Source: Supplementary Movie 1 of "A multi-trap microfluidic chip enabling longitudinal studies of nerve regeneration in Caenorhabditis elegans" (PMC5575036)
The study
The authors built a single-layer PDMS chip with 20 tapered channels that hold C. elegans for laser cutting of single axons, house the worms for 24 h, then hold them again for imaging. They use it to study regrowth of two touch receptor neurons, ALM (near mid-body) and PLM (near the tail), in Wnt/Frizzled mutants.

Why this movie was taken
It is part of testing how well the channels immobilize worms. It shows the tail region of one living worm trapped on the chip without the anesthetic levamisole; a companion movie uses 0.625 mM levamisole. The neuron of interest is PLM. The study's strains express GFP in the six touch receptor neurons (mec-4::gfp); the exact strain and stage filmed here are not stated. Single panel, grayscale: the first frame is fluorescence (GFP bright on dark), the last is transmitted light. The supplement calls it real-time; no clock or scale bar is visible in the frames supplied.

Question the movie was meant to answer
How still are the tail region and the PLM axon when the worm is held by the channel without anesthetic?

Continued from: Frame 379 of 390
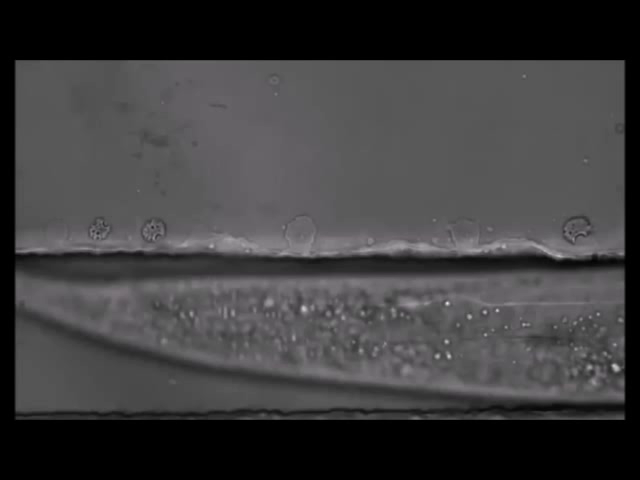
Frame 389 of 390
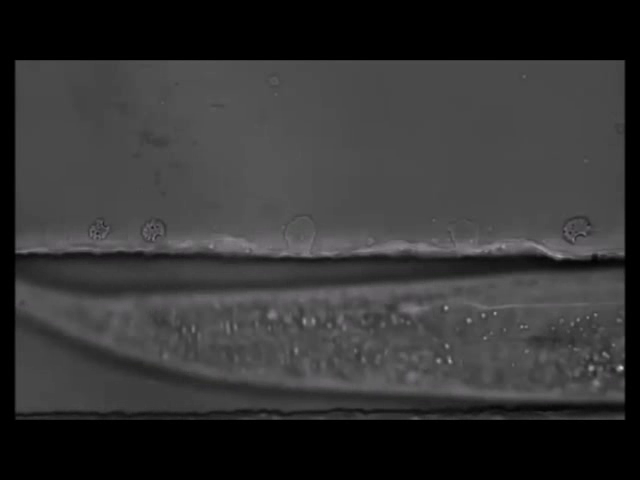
The worm bows the body ahead of its tail tip further toward the side of the original swing. The granule region shifts by about a seventh of the local body width, while the visible tapering end moves less, so the bow deepens rather than the whole tail swinging. Body-wall muscle farther forward probably shortened on that side. Elastic strain released as the body came off the channel wall, or a tip held at that wall, could contribute.

The PLM axon's kink is carried the same way by about a quarter as much and the headward axon next to it tilts slightly, while the axon's farthest headward end barely moves. The hinge therefore lies headward of the kink again, so my last note's steady forward axon was too broad a claim. The tailward granules are drawn out even more along their direction of travel, so the body was moving, probably faster, as this image was taken; dimmer illumination softens them too.

Across the movie, the channel without levamisole holds the most headward axon well, but the tail keeps changing posture and carries the PLM soma and nearby axon with it.

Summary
The worm bends its tail inside the channel, carrying the GFP-filled PLM neuron with it. Paired body-wall muscles probably drive this by contracting on one side as the other relaxes; in other work the PLM axon is ensheathed in epidermis and attached to it by hemidesmosome-like structures [PMC6952388], which explains why it follows. Between frames 91 and 140 the tail swung to one side, moving the PLM soma by about 1.8 times the width of its glow at half brightness. The soma then stayed almost in place to frame 168 while the body ahead of it bowed. The tail eased, then swung back, returning the soma to its starting sideways position by frame 222, and made small shifts both ways through frame 307. In transmitted light (frames 308–389) the tapering tail had clearance beside it, bent again, swung to the opposite wall by frame 350, and the body ahead of it then bowed away from that wall. The most headward axon barely moved, and the axon showed no clear break. Active contraction is the likeliest cause of the large swings; recoil, wall contact or flow may explain smaller shifts. The movie holds only about 28 different camera images, each repeated for roughly ten frames, and no clock is visible. Speeds are therefore unknown, and stillness between updates is not a pause by the worm.

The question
Without levamisole, the tail is not still. The PLM soma and nearby axon travel by up to about 1.8 soma widths (frames 91–140, reversed over frames 177–222), with nearly one soma width between two successive images. The tapering end later swings by a little more than its local width (frames 329–350). The axon's headward end stays nearly fixed, and the kink moves only modestly. The soma keeps its place over several separate images (frames 135–168) and the tail over two (350–362), but both holds end in renewed movement, and the axon near the soma also blurs. In the companion movie with 0.625 mM levamisole, the soma stays within about a twentieth of its width. The contrast supports the need for the drug, but it rests on one movie per condition and has no time scale.

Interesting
1. The PLM axon keeps an arched kink with bright points through bends in both directions. Its feet spread by about 8% in the first swing and did not close again on the return, so it does not simply follow tail posture. It is probably a fixed irregularity, with varicosities possible (moderate confidence). In other work, ALM axons near the neutral bending axis feel little compression, and axons buckle during movement when β-spectrin is defective [PMC5298879]. Confocal stacks before loading and after release, with membrane and epidermal-attachment markers, would separate a fixed kink from trapping-induced slack.

2. The hinge of the bend shifts from tailward to headward of the kink. This could reflect changing regional muscle activity rather than channel geometry alone (moderate confidence). Muscle calcium imaging at a true, continuous frame rate, with paralysed worms as a passive control, would test it.

3. The axon near the soma blurs during bending and recovers. Part of this is probably motion during the exposure: in transmitted light the moving granules are drawn out along their direction of travel while forward ones stay round. Changes in the soma's brightness and width suggest some tilt or roll as well (moderate confidence). Short exposures with fast volumetric imaging would separate the two, and could measure whether bending strains the axon, which might matter for regrowth after cutting.

